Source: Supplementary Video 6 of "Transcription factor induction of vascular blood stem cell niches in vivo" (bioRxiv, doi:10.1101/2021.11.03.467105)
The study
The authors look for the transcription factors that control gene expression in the endothelial cells of the blood stem cell niche. In zebrafish embryos this niche is a venous plexus in the tail, the caudal hematopoietic tissue (CHT). They overexpress candidate factors and film living embryos.

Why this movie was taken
It follows a GFP-positive cell outside the CHT in an embryo injected at the one-cell stage with a three-factor pool (ETV2, SOX7 and Nr2f2), each driven by the ubiquitous ubi promoter. Green is mrc1a 1.3kb:GFP, a reporter normally highest among vessels in CHT venous sinusoidal endothelium. Grayscale is kdrl:mCherry, a pan-endothelial marker. The caption places the green cell close to a dorsal longitudinal anastomotic vessel. Single panel, spinning-disk time-lapse; a frame every 5 min for a stated 20 h, no printed clock. The embryo's age at the start is not stated. Scale bar 30 µm. The caption heading says 125bp reporter, but its text and the frame label say 1.3 kb.

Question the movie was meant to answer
What happens over time to the GFP-positive cell's shape, position and relation to the nearby vessel, if anything?

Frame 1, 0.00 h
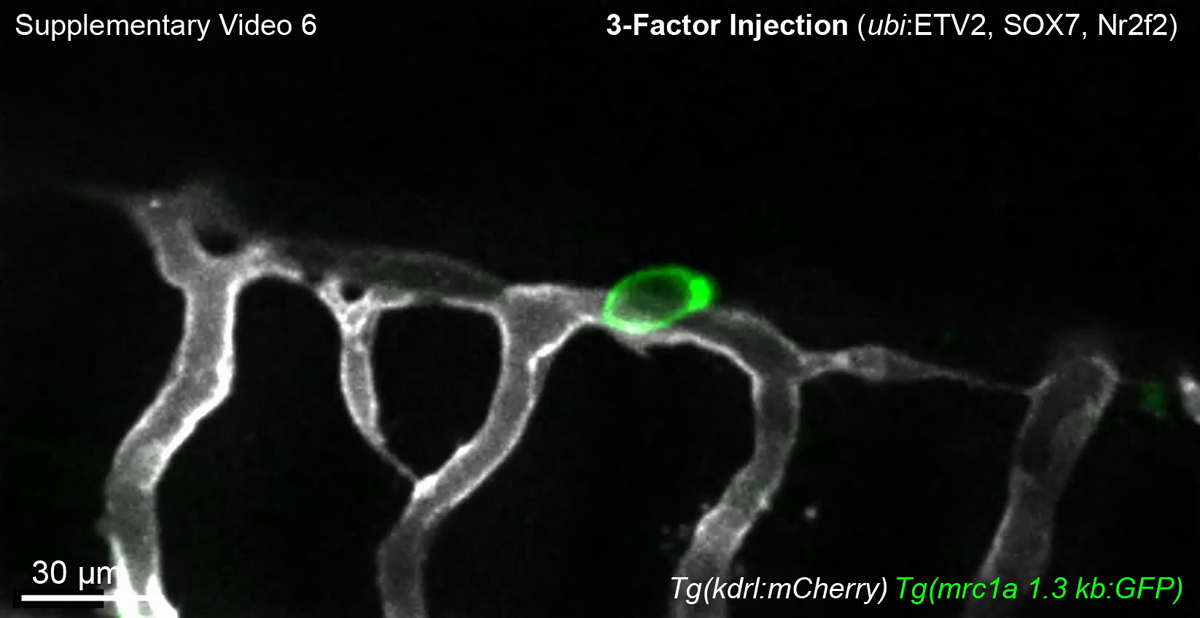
The vessels here are the upper ends of the trunk or tail intersegmental vessels, which climb between the somites and join along the back as the dorsal longitudinal anastomotic vessel (DLAV). Endothelial cells build this network by sprouting, meeting neighbours and opening lumens, and kdrl:mCherry marks them all. The network is uneven: several segments are wide tubes with bright walls, but one stretch of DLAV is only a thin strand joined to the next vessel by a faint link, and a side branch tapers to a fine link with an intersegmental vessel. One frame cannot show whether these thin connections are opening or being removed.

These vessels show little mrc1a reporter, as expected outside the CHT. ETV2 can drive endothelial fate, SOX7 supports vascular development and Nr2f2 promotes venous identity. Expressed mosaically after injection, they may switch on the niche-like enhancer in cells that would not normally use it. The movie asks whether such a cell also behaves like endothelium.

One cell expresses the reporter strongly. It is a smooth oval about 24 µm long, lying against or over the DLAV, with no clear protrusions. Its GFP is concentrated in a rim and at one end, around a dimmer interior that could be a vacuole, a lumen-like space or the nucleus. One projected view cannot show whether it is integrated into the vessel wall or merely overlies it, and its origin is unknown.

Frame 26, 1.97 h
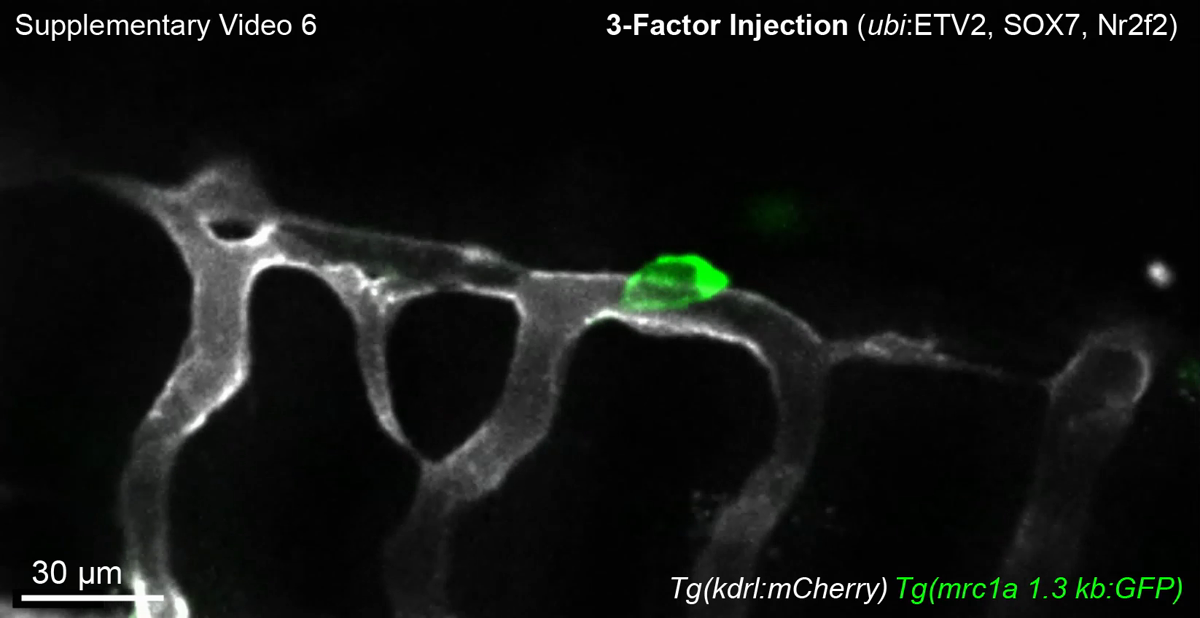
The reporter-positive cell is remodelling without migrating: it keeps its place on the DLAV, about 23 µm long, but turns from a smooth oval into an angular body, its GFP gathering in a wedge at one end. GFP strands now cross the once uniform dim interior, which fits cytoplasm threading between vacuoles or lumen-like spaces better than a single nucleus, though a membrane folding over would look similar. In other zebrafish work, muscle fibres forced to express Etv2 form large vacuoles before they extend processes and join vessels (PMC3708712), so vacuoles would suit a converting cell. It has no long protrusions, so it is not sprouting like a tip cell. Where the body projects beyond the vessel it carries almost no kdrl:mCherry, while the vessel's mCherry continues beneath its lower half, so at this stage it probably lies on the vessel and expresses the endothelial marker weakly if at all.

Small mobile kdrl:mCherry-positive bodies gather beside it from about 0.3 to 1.65 h, then leave; they may be endothelial debris carried by macrophages.

The host endothelium is also rearranging. A small gap where the side branch joins the DLAV narrows steadily after 0.6 h and almost closes as its walls draw together, which need not mean that they fuse. The thin DLAV strand remains unopened.

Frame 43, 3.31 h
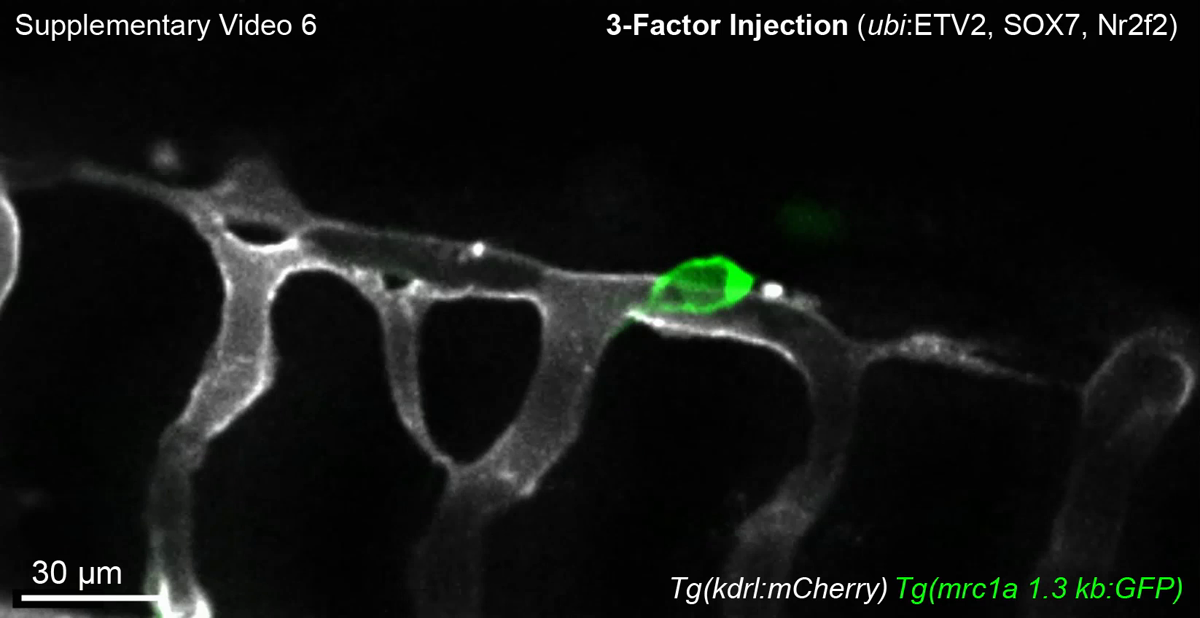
The reporter-positive cell puts out its first process. From about 2.2 h a faint GFP tail, under about 10 µm long, extends from the end opposite the bright wedge and follows the lower DLAV wall toward the nearest intersegmental vessel. It persists to 3.31 h, so the cell is probably polarising and spreading along endothelium, though a single projection cannot show whether it has joined the wall. The cell body keeps its place relative to the vessels, which drift with the embryo. Its GFP rim and cross-strands still surround dim compartments, supporting vacuole-like spaces without showing a connection to the vessel lumen.

Mobile kdrl:mCherry-positive bodies return, overlapping the cell around 2.4 h and later sitting beyond its wedge. The cell stays intact, so there is no sign it is being engulfed.

The side-branch gap reopens from 2.2 h and stays open, so its walls had only drawn together temporarily. The larger gap in the neighbouring junction lengthens, while the thin DLAV strand remains unopened.

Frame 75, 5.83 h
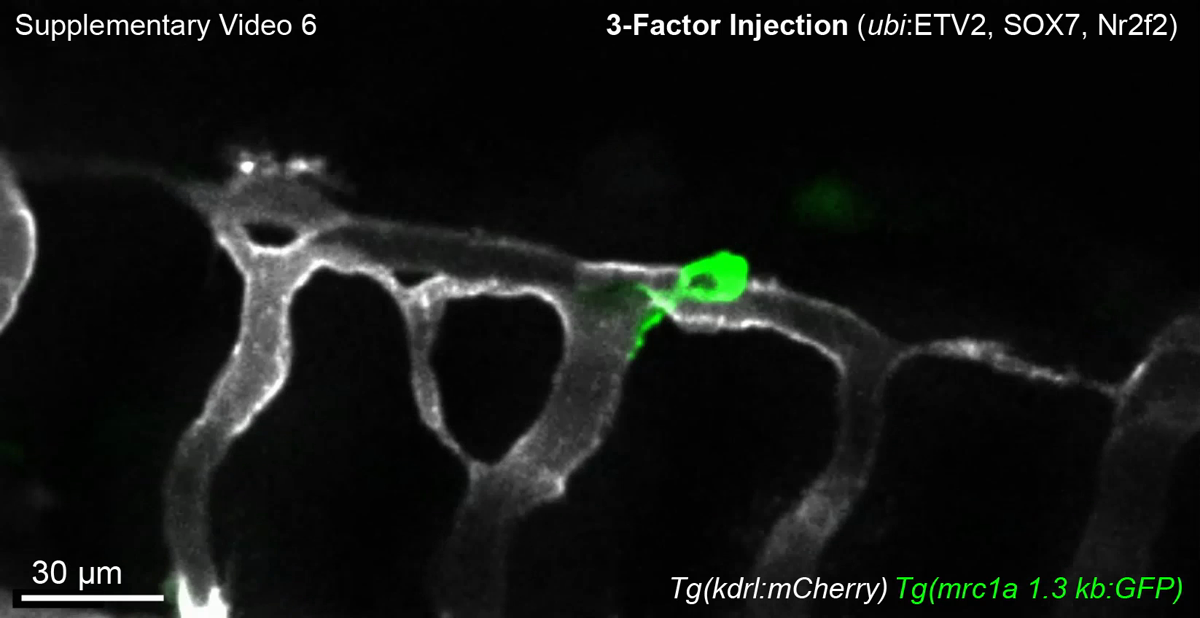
The reporter-positive cell draws its body together while its process grows along the nearest intersegmental vessel. The tail is visible throughout, sharpens into a GFP-rich strand by about 5 h, and at 5.83 h reaches about 17 µm from the body, tracing the vessel's edge. From about 4.5 h a fainter GFP patch spreads over the vessel top, perhaps a thin lamella. By about 5.3 h the host's kdrl:mCherry is down to roughly half where this patch lies. An overlying sheet alone should not dim it, so the lamella may be taking the place of part of the host wall. The body shortens to about 15 µm, mostly because its far, wedge end withdraws several micrometres relative to the vessels. This suggests cytoplasm shifting toward the process, as in an endothelial cell spreading on a wall, but macrophage-like crawling over the vessel would look similar so far.

The several dim compartments of 4.2 h reduce to one small one, so the vacuoles probably fused, collapsed or were resorbed, with no visible opening into the lumen.

Mobile kdrl:mCherry-positive bodies brush past near 5 h without engulfing the cell. The thin DLAV strand brightens and keeps its fine link to the next vessel but remains narrow.

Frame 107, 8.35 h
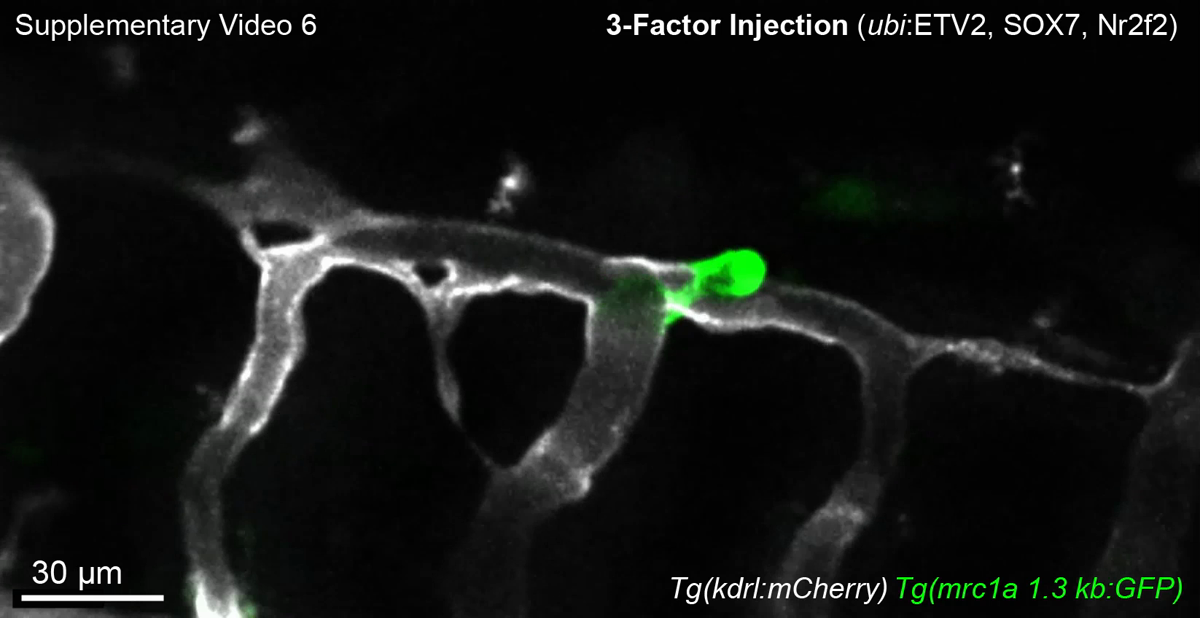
The reporter-positive cell gives up its advance but keeps its contacts. Its process along the intersegmental vessel still reaches far at 6.2 h, then shortens, mostly by about 7.5 h, from roughly 17 to 10 µm. The body barely shifts relative to the vessels, which weakens the macrophage-like crawling idea. By 8.35 h it is a rounded bulb with two GFP-rich arms reaching the DLAV and the vessel junction, around a dim space. The faint GFP patch over the vessel top persists, and host kdrl:mCherry stays dim beneath it, as expected if a flat lamella sits in the wall. The cell is probably exchanging an exploratory process for broader anchorage, but integration into the wall remains unproven.

The host side branch appears to be pruning: its lower link to the intersegmental vessel stretches into a fine thread and its shaft thins, probably as endothelial cells withdraw toward the DLAV. The gap at its top widens and rounds by about 7 h, while the thin DLAV strand stays narrow.

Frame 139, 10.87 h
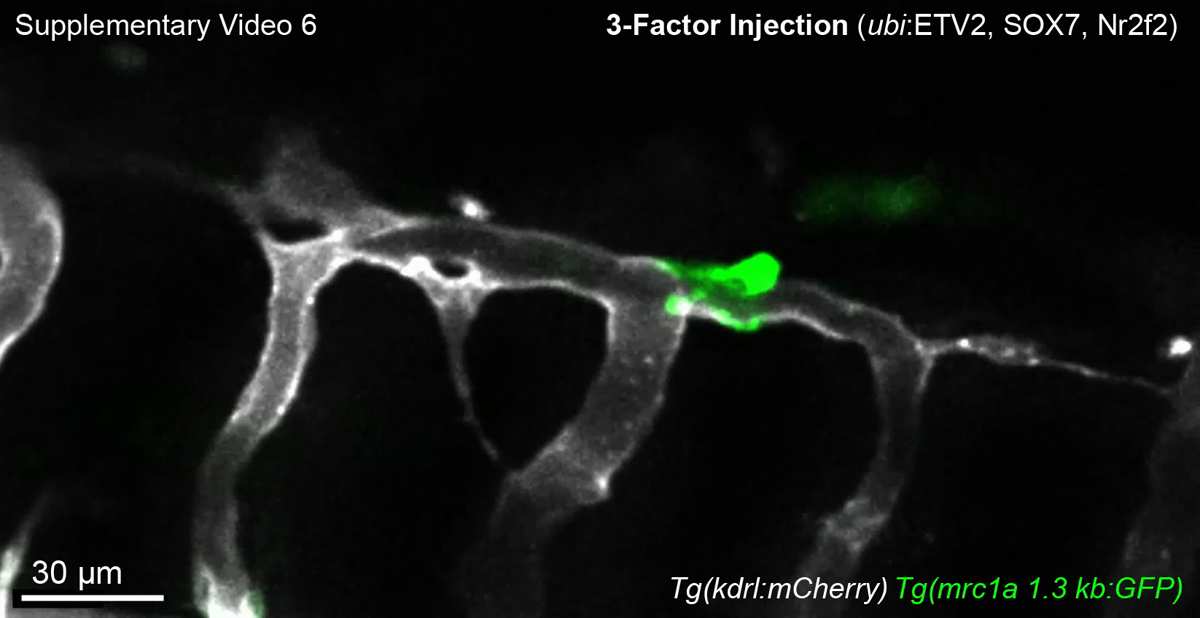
The reporter-positive cell is spreading around the DLAV, the strongest sign so far that it behaves like endothelium. From about 9.2 h GFP extends down across the vessel, and by 10 h a separate GFP-rich stretch follows the lower wall. At 10.87 h GFP traces both walls over roughly 20–25 µm, with dim lumen and fine strands between them. The bulb still projects beyond the upper wall, so the cell is probably flattening around the tube from a thicker cell body. It could be inserting into the wall or wrapping the outside as a perivascular cell would; this projection cannot separate them. Meanwhile the faint patch over the intersegmental vessel shrinks, condensing at the junction by 10.47 h, so the cell probably withdraws that lamella as it spreads on the DLAV. Host kdrl:mCherry there regains its brightness by about 10.3 h, which suggests host endothelium closes over the place the lamella had held.

Host pruning continues: the side branch's lower thread becomes barely traceable near the intersegmental vessel but is still attached. The gap at its top flattens into a slit between thickened walls, consistent with retracting endothelium gathering there. The thin DLAV strand remains narrow.

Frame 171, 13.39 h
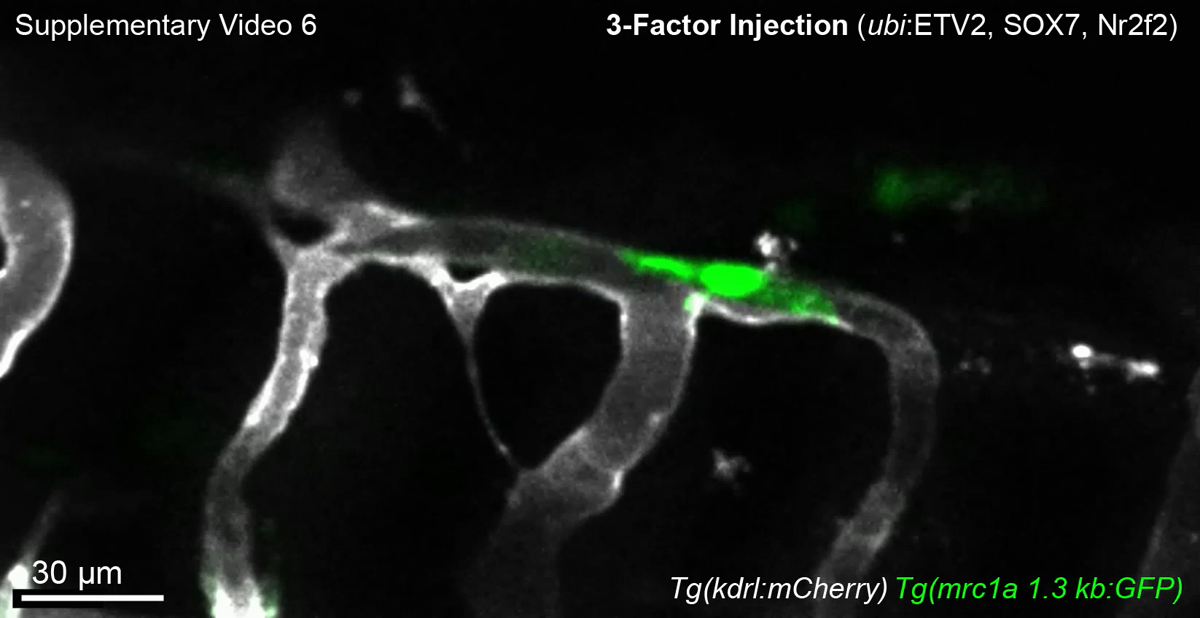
The reporter-positive cell is flattening into the shape of a vessel-lining cell, nearly doubling its length along the DLAV from about 25 to 47 µm. The protruding bulb sinks to an oval flush with the upper wall, probably the thick region around the nucleus. One arm lengthens along that wall, and from about 12.1 h a thin GFP sheet spreads the opposite way across the vessel's face, ending obliquely at the lower wall. The lower-wall GFP fades or merges into it, while one spot stays at the intersegmental corner like a residual foothold. Along this stretch the host's kdrl:mCherry-positive upper wall is missing, although it is distinct just beyond the cell. A cell lying outside an intact wall should leave that wall visible, so this favours incorporation, short of proof in one projection.

The thin DLAV strand is destroyed: it brightens and beads from about 12.1 h, splits at about 12.5 h just after a mobile body arrives, and is gone by 13.1 h, leaving kdrl:mCherry fragments that scatter. This fits endothelial death rather than simple retraction; in zebrafish brain a minority of prunings involve apoptosis, with phagocytes arriving afterwards (PMC6031709). The adjoining vessel remains as a smooth bend. The side branch's thread still reaches its intersegmental vessel.

A faint GFP patch appears on the DLAV beyond the leading arm from about 11.4 h.

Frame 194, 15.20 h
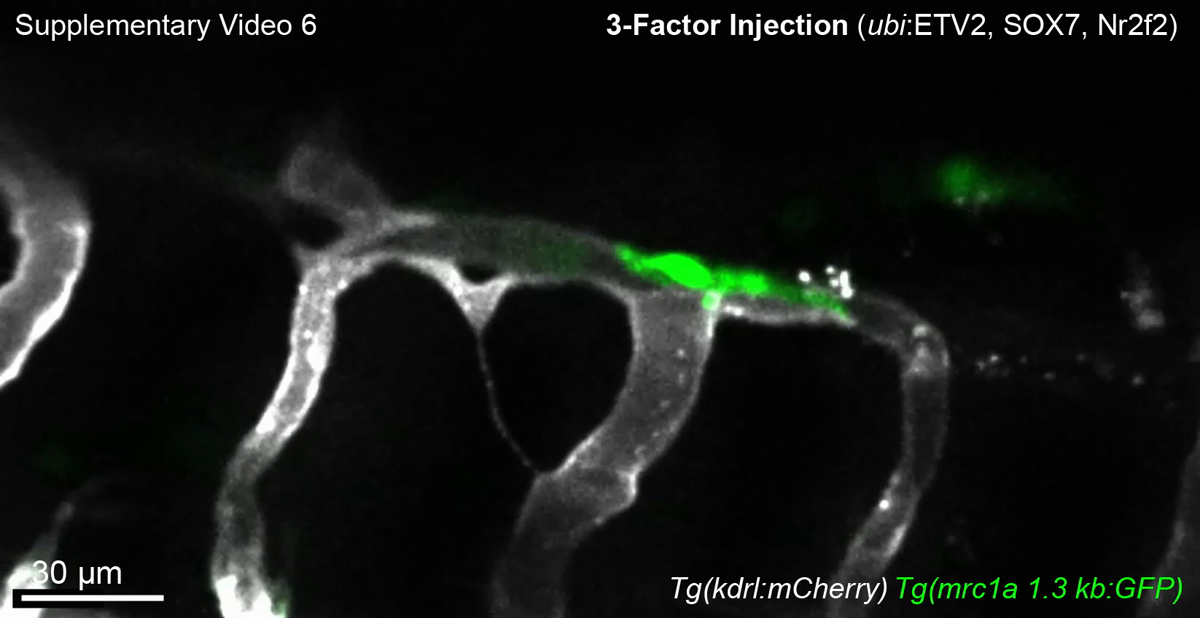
The reporter-positive cell moves its thick body along the DLAV while its ends barely shift, so contents are being redistributed within an already spread cell. The body stays put until about 14.3 h, elongates, and re-forms as an oval by 15.20 h on the other side of the intersegmental junction, roughly 15 µm away relative to the vessels. The leading end advances only a few micrometres and the far end holds its place on the lower wall, keeping the cell near 48 µm long. If the bulge contains the nucleus, as I suggested, this is probably nuclear translocation, which endothelial cells show when they rearrange within vessels. Behind it, the broad sheet narrows into a clumpy GFP strand. The cell could still be flattened on the outside of the wall.

The destroyed strand is not rebuilt: its large fragments leave, while fine kdrl:mCherry specks still mark its path. Mobile bodies, perhaps debris-laden macrophages, pass by and gather near the reporter-positive cell's far end without engulfing it. The side branch's thread remains attached.

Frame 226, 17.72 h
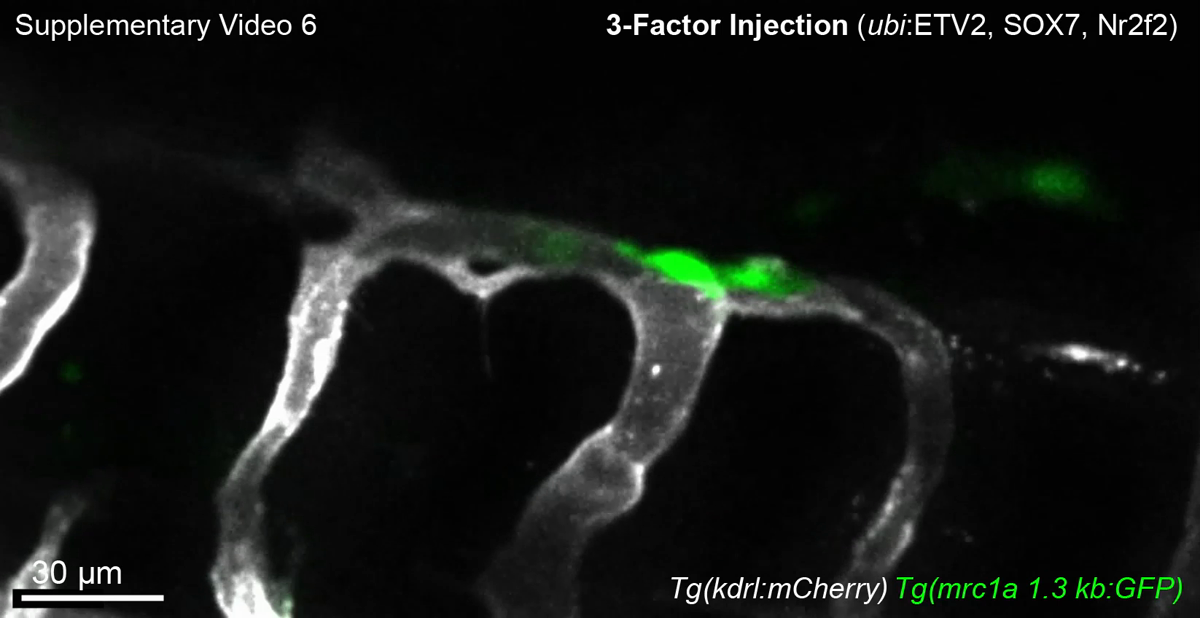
The side branch finally completes its pruning: its thread snaps close to the intersegmental vessel at about 15.8 h, leaving a short stub there, and within one 5-min interval the upper part recoils, shortening from about 35 to 22 µm. So fast a shortening suggests the thread was under tension. It then shortens slowly while its base is drawn up into the DLAV, with the slit above still open. This is retraction without the widespread fragmentation seen in the destroyed strand, so the two connections were lost differently.

The reporter-positive cell stays anchored on the DLAV but draws in its far end across the interval, shortening from about 48 to 41 µm. The trailing GFP gathers into a second lump, joined to the oval by a narrow neck. This is probably cytoplasm following the shifted body, but some may be lost to scavengers. From about 15.5 h several of the mobile kdrl:mCherry-positive bodies above the far end also carry GFP, which earlier mobile bodies lacked, and from about 16.1 h a double-positive body sits on the lump. Macrophages taking up shed pieces of the trailing sheet would explain this, as would fragments breaking off the cell; macrophages are not labelled.

A faint GFP patch beyond the leading end becomes more distinct, perhaps a weakly expressing neighbour or a thin sheet of this cell. An elongated mobile body follows the lost strand's debris, as a scavenging macrophage might.

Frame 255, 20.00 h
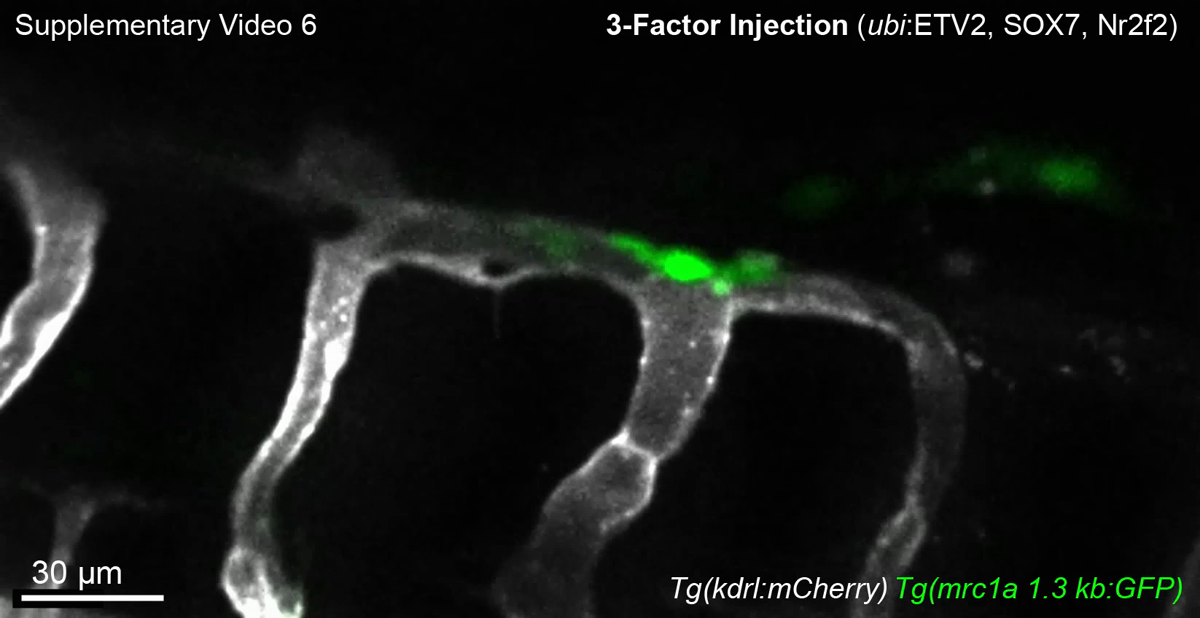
The reporter-positive cell consolidates on the DLAV, still withdrawing its trailing side. The oval stays at the intersegmental junction while the second lump shrinks and dims, mostly after about 18.5 h, and its far end draws in, shortening the cell from about 41 to 36 µm. One dominant body remains, which argues against division. The lump still carries its kdrl:mCherry-positive body, which fades, so uptake or breakdown of trailing material may contribute to the loss. The small GFP spot below the neck is the foothold at the intersegmental corner, kept since about 10.3 h. Where the trailing sheet has left, host kdrl:mCherry again spans the tube, as if neighbouring endothelium has reclaimed that wall. The leading arm thins and advances a few micrometres, and the faint patch ahead of it becomes streaky, perhaps a continuation of this cell.

Over the whole movie, the cell changed from a rounded body into an elongated one closely fitted to the vessel, as expected if it adopted endothelial behaviour. Integration is favoured by the gap in host mCherry along the cell but remains unproven.

The pruned branch's thread retracts further, its base flattens into the DLAV and the slit above narrows. Lower down, a dim kdrl:mCherry-positive tip again shows thin lateral processes by about 19–20 h, like those faintly visible before this interval, so it may be probing rather than newly sprouting.

